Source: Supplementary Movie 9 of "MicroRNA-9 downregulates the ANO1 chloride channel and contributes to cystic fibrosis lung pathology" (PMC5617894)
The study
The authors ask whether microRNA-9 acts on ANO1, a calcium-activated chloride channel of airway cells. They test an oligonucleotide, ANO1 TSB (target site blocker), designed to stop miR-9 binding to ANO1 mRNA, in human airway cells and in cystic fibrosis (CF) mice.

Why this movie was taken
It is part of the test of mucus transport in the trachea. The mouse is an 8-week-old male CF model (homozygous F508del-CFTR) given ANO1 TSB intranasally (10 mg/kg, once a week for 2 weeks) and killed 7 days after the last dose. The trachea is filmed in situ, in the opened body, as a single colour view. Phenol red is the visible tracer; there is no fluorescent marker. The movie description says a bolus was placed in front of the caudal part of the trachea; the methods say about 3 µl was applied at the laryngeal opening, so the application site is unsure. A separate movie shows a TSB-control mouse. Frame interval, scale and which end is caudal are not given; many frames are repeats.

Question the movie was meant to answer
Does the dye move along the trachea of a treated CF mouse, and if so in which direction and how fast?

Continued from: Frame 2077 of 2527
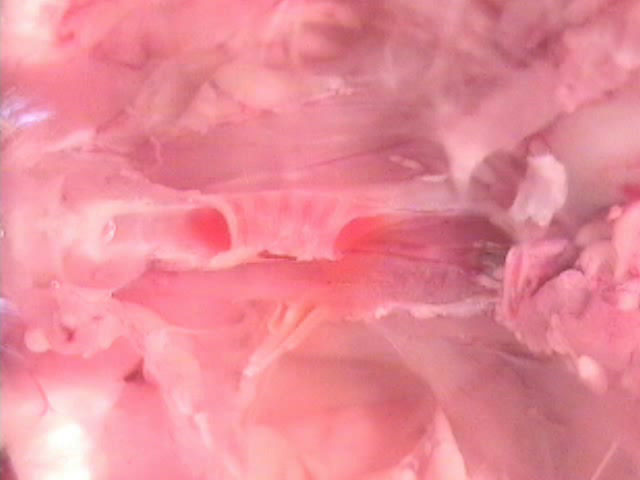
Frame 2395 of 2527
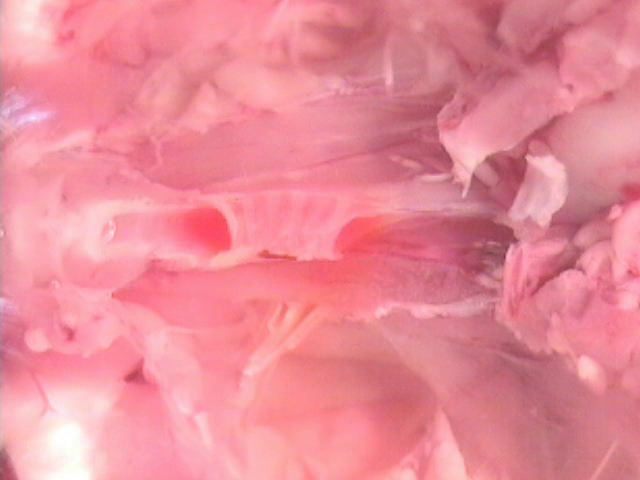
The ringed segment goes on delivering dye to its far opening. The red in the hollow deepens and its margin advances by about half a ring spacing, while the reservoir at the curved rim and the stain on the muscle below both pale. Gain at one end and loss at the other fit net transport through the lumen. The ringed wall, no longer shaded by drifting material, settles back to the level tint it had before the veil, as a tube still filled with dye should.

The hollow now looks redder than the reservoir. That need not mean dye is being concentrated: the dye emerging now left the reservoir earlier, when the reservoir was stronger, and depth of liquid also affects apparent colour. Retention against the last ring could add to it. Cilia could supply this directed flow, but slow passive drainage could too.

Outside, the veil clears from the tissue beyond the rim, exposing the flap's neighbouring tag by frame 2130 and most of the upper tissue by 2395, so suspended material has drifted off or settled. Since the reservoir pales even as the liquid clears, real dye loss is more likely than haze.

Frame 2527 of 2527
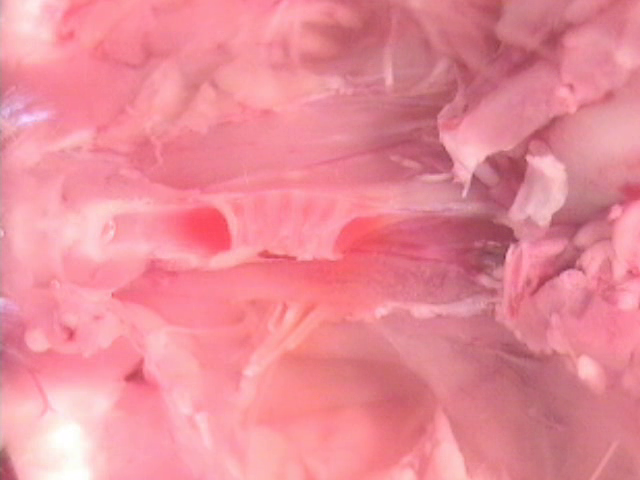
Dye is still entering the hollow at the end of the movie. The red region against the last ring deepens further and its margin keeps creeping onward, while the reservoir at the curved rim pales slightly; supply still exceeds loss. The rings hold a level tint. The tissue beyond the rim stays mostly clear of haze, so drifting material no longer confuses the reading.

The movie as a whole therefore supports net dye movement from the pipette end to the far opening. Dye reddened successive rings, about one ring spacing per 225 frames, reached the hollow roughly 650 to 900 frames after delivery, and then spread about two ring spacings into it, at less than half that pace. The direction is toward the larynx only if the curved rim is caudal, as the broad pale structure around the hollow's far end, possibly the larynx, would suggest. With frame interval and scale unknown, these are relative rates only. Cilia are a plausible motor, but slow passive flow remains possible, and this mouse alone cannot show what ANO1 contributes.

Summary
The trachea is a cartilage-ringed tube whose secretory cells keep a thin liquid layer in which cilia can carry mucus toward the larynx. F508del impairs CFTR-dependent secretion; ANO1 offers another chloride route. Phenol red reports only the final step, transport.

Until about frame 319 the airway was mainly handled: its ringed segment bent, rolled and recoiled passively under the pipette. By frame 337 the pipette had left a dye pool at the curved rim, probably a cut opening, plus a hooked streak. That streak crossed the hollow and flanking muscles by frame 390, so it floated in overlying liquid, and it had largely cleared by frame 973.

A slower process ran inside the tube. The rings reddened one after another from the rim toward the hollow between frames 337 and 973, while muscle above the trachea kept its tone. The last ring and the hollow's edge followed by about 1291. The red region in the hollow then grew to the last frame, 2527, as the reservoir paled. Cilia are a plausible motor, but none are resolved.

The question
The movie answers this partly. Dye does appear to move through the ringed segment, from the pipette end to the opposite opening. The early streak (frames 337–973) should not be counted, because it floated outside.

The luminal front passed about one ring spacing per 225 frames and reached the hollow roughly 650–900 frames after delivery. It then spread about two ring spacings into the hollow, at about one spacing per 550 frames. Without frame interval or scale, these cannot become true speeds. The direction is toward the larynx only if the curved rim is caudal, which the anatomy suggests but does not prove.

In the TSB-control movie, dye also reddens successive rings beside its pool, but its front settles by about frame 1400–1700 and hardly moves to the end (frame 5115). That fits weaker onward transport there, but it is one mouse, prepared differently, with no exposed hollow, more tissue hiding the wall and an unknown time base. It does not prove an ANO1 TSB effect.

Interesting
First, the dye front can be followed through the wall itself, most clearly in the gaps between rings (frames 337–973). I am fairly sure of the sequence, less sure of the motor. The floating thread widens only slightly, so diffusion alone looks too slow, but drainage or denser dye creeping along the floor could do it. Cilia in other submerged mouse tracheas do carry particles cranially (PMC2654158). Arresting cilia, or tilting the tube the other way, would separate these.

Second, the hollow ends redder than the reservoir. Emerging dye left when the reservoir was stronger, and may also be retained against the last ring by mucus or a sheltered recess. Confidence is low, because liquid depth affects colour. Bead tracking and mucus staining across the cut edge would help. A link to ANO1 is not simple either: particle transport was not reduced in resting mouse tracheas lacking TMEM16A in ciliated cells, although ATP and carbachol no longer enhanced it (PMC5622110).

Third, liquid outside the airway carries dye across muscle (frames 337–973), and a veil later sways beyond the rim. Between about frames 1650 and 2080 its shade makes the rings look briefly redder, which is not a second pulse of dye. Whether exposed cilia help drive these currents is a guess; plugging the tube would test it.

